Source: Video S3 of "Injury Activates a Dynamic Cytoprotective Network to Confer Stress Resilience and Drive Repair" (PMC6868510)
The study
The authors wound the epithelium of living Drosophila embryos with a laser, film the repair, and use genetics to ask how the repairing tissue copes with stress such as reactive oxygen species and DNA damage.

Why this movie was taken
UV-A micro-irradiation (405 nm confocal laser scanned over chosen cells) is used as a test of how epithelial cells near a wound respond to stress. Magenta: nuclei (His2Av-mRFP). Green: cell outlines (E-cadherin-GFP). No other genetic change is stated. Two panels side by side: left, cell targeted 15 min post-wounding; right, cell targeted 90 min post-wounding. The asterisk marks the targeted cell; the dashed white line in the first frame outlines it. The wound itself is not labelled in the frames. One time point per minute; the printed clock runs from 0 to 18 min in each panel. Scale bars 5 µm.

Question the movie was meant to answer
What happens to a UV-A-targeted epithelial cell and its outline over the following minutes, and is it the same or different at the two times after wounding?

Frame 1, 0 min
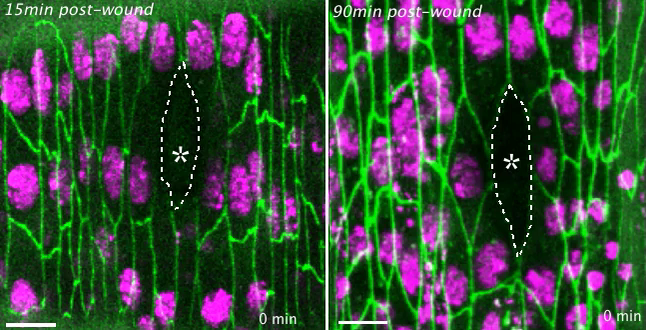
This is the living embryonic epidermis of Drosophila, a single sheet of elongated cells. E-cadherin-GFP marks the adherens junctions, where cadherins on adjacent cells bind each other and couple to actomyosin, so the sheet can carry tension without leaking. His2Av-mRFP marks chromatin, one nucleus per cell. In other work, UV-A drives reactive oxygen species and DNA damage, and a badly damaged epithelial cell may shrink and be expelled while its neighbours draw their junctions together beneath or around it. The experiment asks whether a cell near a wound copes with this insult, and whether its response depends on the time since wounding.

At 0 min both targeted cells still occupy full, spindle-shaped territories between intact neighbours, so neither has visibly collapsed. Both have lost nuclear and junctional signal, most likely because the 405 nm scan bleached the fluorophores; this is not evidence that chromatin or adhesion is gone. In the 90 min tissue, an adjacent nucleus is dimmer on the side facing the target, which fits light spilling over. Neighbour junctions therefore have to report the targeted cell's shape.

The 90 min tissue also contains small, round His2Av bodies away from the target, probably debris from dead cells, perhaps engulfed by macrophages. They were there before any response to this irradiation could develop.

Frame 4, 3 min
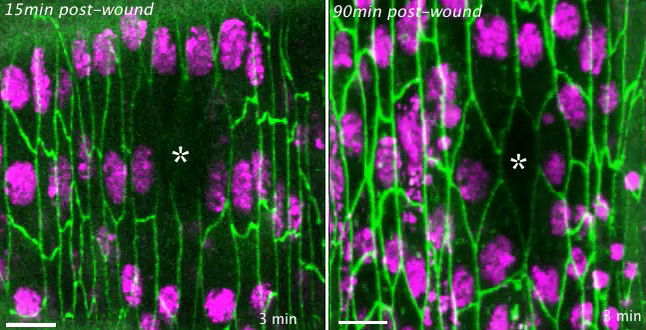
The 15 min target probably starts to give way within 3 min, while the 90 min target does not. In the 15 min tissue most of the target's borders are still too faint to trace, but the junction between the two neighbours at one end now runs about 2 µm into the territory the cell filled at 0 min. The nuclei of those neighbours have shifted about 0.6 µm the same way, although nuclei farther off have not. Refilling of a bleached junction could imitate the first change but not the second, so these neighbours are probably being drawn in over the cell's tip. The nuclei on its long sides keep their spacing, so any closure has begun from the end.

In the 90 min tissue, the targeted cell keeps about its original 4 µm width and its tapered ends, and its borders reappear as thin E-cadherin lines meeting the neighbours' junctions. This supports bleaching rather than loss of adhesion at 0 min: in this epidermis a mobile fraction of E-cadherin is known to return by diffusion along the membrane and, more slowly, by endocytosis and recycling (PMC4760304). Its interior stays darker than the adjoining cytoplasm, as expected if its membrane still separates it from them.

Away from the 90 min target, a fragmented His2Av mass changes shape within minutes, which strengthens the guess of a macrophage carrying debris.

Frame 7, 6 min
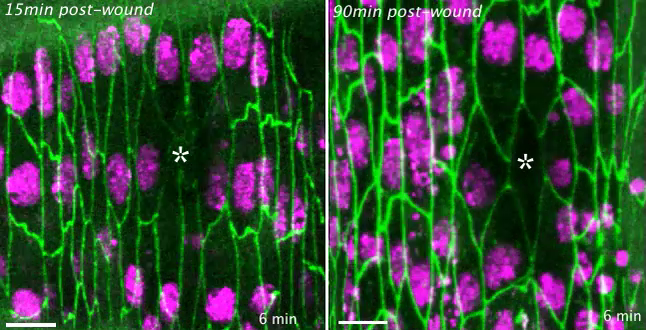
The neighbours are now visibly sealing over one end of the 15 min target, while the 90 min target narrows only slightly. In the 15 min tissue, the junction shared by the two neighbours above the target has lengthened about 5 µm into the cell's original territory. Their nuclei have followed by about 1.4 µm, so this is movement of cells as well as refilling of bleached junctions. Beaded E-cadherin segments come back around the shrinking territory, including below its centre. Flanking nuclei keep their spacing, so the cell is closing mainly along its long axis; actomyosin in the neighbours, in the target itself, or both could be pulling, and neither marker reports it.

At 90 min the borders keep meeting the same neighbours in a spindle-shaped outline about 3.7 µm wide. The apical area has eased from about 44 µm² at 2 min to about 37 µm², while the cells on either side have not lost area. The cell gives a little under tension, but it is not being closed over.

Neither target's nuclear His2Av has returned, and the nucleus beside the 90 min target is still dimmer on its near side. This fits bleaching, since chromatin-bound histones exchange slowly while cadherin is replenished.

Away from that target, the fragmented His2Av mass draws together and shows ring-like bodies while the overlying junctions barely change, as expected for a macrophage with phagosomes moving beneath the epidermis.

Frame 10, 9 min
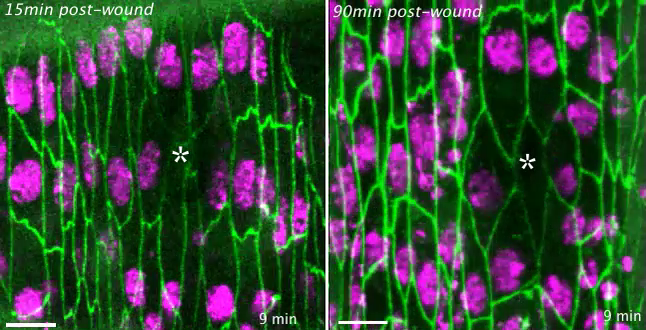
The 15 min target has lost most of its apical length by 9 min. The junction between the neighbours above it now reaches about 7 µm into the original territory, and the nuclei of those neighbours have moved about 2 µm toward the target. From below, E-cadherin beads have gathered into a cluster about 3.5 µm inside the cell's original lower tip. An oblique E-cadherin border now joins the advancing junction from one side. About 4 µm remains between the two ends of a cell that began about 14.5 µm long. Neighbours are therefore taking over the apex end to end. The nuclei on its flanks have not moved inward, because the closing junctions lie above them and the shortening runs along the cell's axis.

The 90 min target keeps its territory in outline. Its E-cadherin borders taper to the same neighbour contacts, but its flanks are now about 3.3 µm apart and its area about 33 µm², a quarter less than at 2 min, while the cells beside it have not shrunk. Adhesion seems to persist, with mild yielding rather than collapse.

Away from the 90 min target, His2Av fragments stretch out and then regroup around a ring-like body within minutes, supporting macrophage-carried debris. The large oval body above them stays put and may be an epidermal nucleus lying over it.

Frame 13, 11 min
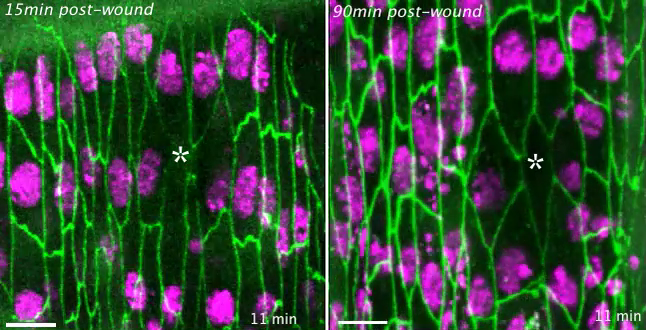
The 15 min target's apex has nearly closed. Between 9 and 11 min the junction above it advances roughly another 1 µm, and the oblique border meets it at a sharp vertex that has moved toward the E-cadherin cluster below, leaving under 3 µm between the two. The nuclei of the neighbours above have now been drawn about 3 µm toward the target. Neighbour junctions are meeting where the target's two long sides stood, which a bleached but full-sized cell could not produce. The markers do not show whether the cell body has left the sheet.

The 90 min target keeps its place and goes on refilling its junctions. E-cadherin now forms nearly continuous borders along both flanks, still meeting the neighbours at the same contacts. Its area, about 31 µm², and its width, about 3.3 µm, differ little from 9 min, so its earlier mild shrinkage is slowing. Neighbours that were extruding it should be shortening these borders toward one point, so the frames favour retained adhesion and tension.

Away from the 90 min target, His2Av fragments scatter again, and the large oval body changes outline and shows dark holes, so it may overlap a debris-laden macrophage.

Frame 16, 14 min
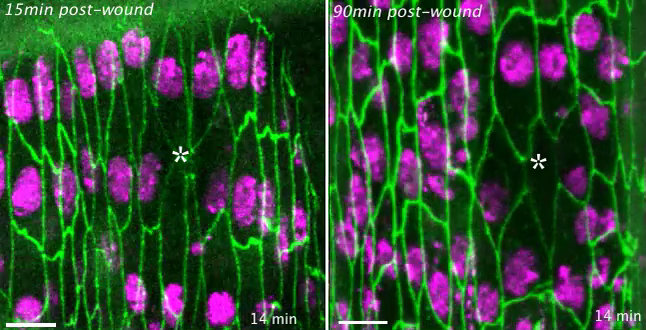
Closure of the 15 min target's apex is essentially complete at 14 min. A faint second oblique junction is now clear opposite the first, so neighbour junctions run in from both sides, above and below to one small site rich in E-cadherin, like the centre of a rosette. The nuclei above have stopped about 3 µm nearer the target than at 0 min, and E-cadherin at the site has levelled off after rising since the first minutes. The neighbours have therefore probably sealed the surface with junctions of their own, which would keep the barrier tight. Loss of the cell body below and its death are not shown.

The 90 min target still holds its spindle. Its E-cadherin borders keep the same neighbour contacts, and its area, about 32 µm², and the distance between its flanks are unchanged since 11 min within tracing error as cell and neighbours drift together. Its neighbours are not closing over it, which strengthens the case for a cell that retains adhesion and resists junctional tension. This shows retained shape, not repaired DNA or guaranteed survival.

Away from the 90 min target, His2Av fragments keep rearranging around the persistent oval body beneath stable junctions, still consistent with an overlapping macrophage.

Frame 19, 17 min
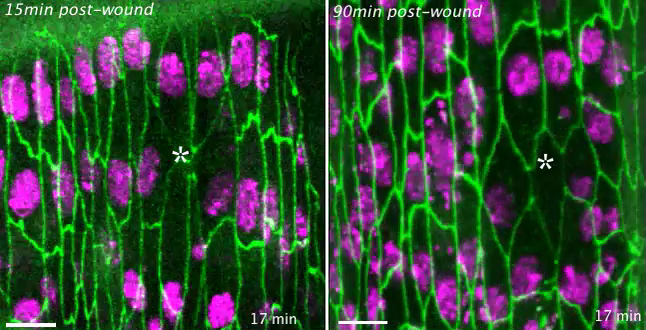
The closed site in the 15 min tissue is now stable, and the 90 min target remains a spindle-shaped member of the sheet. At 15 min, oblique junctions from both sides and longitudinal junctions from above and below still end at one small site beside the target's centre, with two E-cadherin clusters about 2 µm apart. An intact spindle would separate two flanks here. The arrangement hardly changes after 14 min, and the nuclei above stay where they were drawn, so the inward movement of the neighbours has stopped rather than sprung back. The small gap between the clusters may be a remnant of the target's apex, so complete expulsion is not shown.

At 90 min, E-cadherin borders outline a spindle with both flanks about 3.5 µm apart and the same neighbour contacts. The right flank is a little easier to follow, and the cell moves mainly with the tissue. Its area, about 32 µm², matches 14 min, so adhesion and cortex still appear to withstand neighbour tension.

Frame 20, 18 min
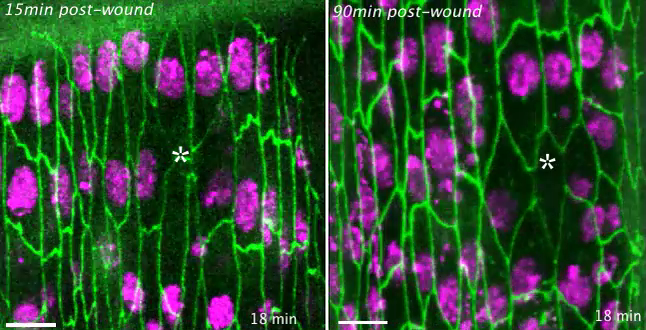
Neither target changes visibly in character in this last minute. In the 15 min tissue, oblique and longitudinal junctions still meet at one small, E-cadherin-rich site, and the gap between its two clusters neither closes clearly nor reopens. The cell that filled a spindle about 14.5 µm long at 0 min has lost nearly all of its apex to its neighbours, most of it by 11 min. The markers cannot show whether its body has been expelled, engulfed or left below.

The 90 min cell keeps a spindle-shaped apex about 3.3 µm wide between separate E-cadherin flanks. It ends about a third smaller than at 2 min, most of that lost by 11 min, and it is a little shorter than at 14 min, when the tissue around it also shortens along this axis. Its adhesion and cortex are still holding against its neighbours' tension.

The difference would fit protection that builds up after wounding, perhaps through Nrf2-driven antioxidant enzymes and Gadd45-assisted DNA repair. In other movies from this study, Nrf2 reporters beside wounds are faint at 29 min and clearly on by about 90 min. E-cadherin and His2Av report neither pathway, and one cell per time point cannot establish the rule.

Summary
The embryonic epidermis keeps its barrier because E-cadherin joins each cell to its neighbours and couples those junctions to contractile actomyosin. A damaged cell that can no longer resist this tension may lose its apex while its neighbours close in. At 0 min both targeted cells fill spindle-shaped territories, but the UV-A scan has probably bleached their E-cadherin and His2Av. In the 15 min tissue, the neighbours then take over the target's apex. From about 3 min the junction between the cells above it lengthens into its territory, reaching about 5 µm by 6 min and about 8 µm by 11 min. The nuclei of those neighbours are drawn about 3 µm the same way, and E-cadherin gathers from below. By 14 min junctions from all sides meet at one small site, which persists to 18 min. Expulsion of the cell body was not seen. In the 90 min tissue, the target's borders refill, most likely by cadherin diffusion and recycling. The cell loses about a third of its apical area, from about 44 to 29 µm² between 2 and 18 min, most of it by 11 min, but keeps separate flanks and the same neighbour contacts. His2Av does not visibly return in either target, as expected for slowly exchanging histones.

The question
The movie answers this for these two cells: the outcomes differ. The 15 min target collapses at its apex, mostly between 3 and 11 min, and its outline is replaced by a convergence of neighbour junctions, best seen by comparing 0, 6, 11 and 14 min. Bleached junctions refilling in place would not put a neighbour-neighbour junction inside the old outline or move the neighbours' nuclei. The 90 min target survives as a shaped member of the sheet for 18 min, though somewhat smaller. Greater resistance at the later time fits protection acquired after wounding, and in other movies from this study Nrf2 reporters beside wounds are faint at 29 min and clearly on by about 90 min. One cell per time and a possibly unequal UV-A dose prevent proof, and these markers do not report ROS, DNA damage or repair.

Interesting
1. The 15 min cell closes along its long axis: its ends approach by some 10 µm and the neighbours above are drawn in, while nuclei on its flanks keep their spacing. Tension along the elongated cells may set this direction, or the target may itself contract; in the pupal notum, caspase-driven loss of apical microtubules starts constriction in dying cells (PMC9233712). My confidence is moderate that the axis matters and low on the cause. Filming myosin and microtubules in target and neighbours, with laser cuts of the advancing junction, would separate these.

2. The 90 min cell shrinks mildly and then slows, while the cells beside it keep their area until late. It may start the same collapse and then resist it, or simply lose some volume. My confidence is fairly low, since early borders are bleached. A membrane marker unaffected by the scan, with several cells per time and Nrf2 or Gadd45 knockdown, would test it.

3. In the 90 min tissue, round His2Av bodies scatter and regroup beneath stable junctions throughout. Macrophages may be carrying corpses through the region, which is fairly likely. A macrophage membrane marker with a phagosome acidification probe would test it.

4. Two nuclei above the 90 min target become rounder and show dark centres, visible by 14 min and clear at 18 min. This could be chromatin rearranging around the nucleolus, nuclear swelling, or simply a deeper optical section, since nearby nuclei also dim. My confidence is low. Volume imaging with lamin and nucleolar markers, in irradiated and unirradiated tissue, would separate these.

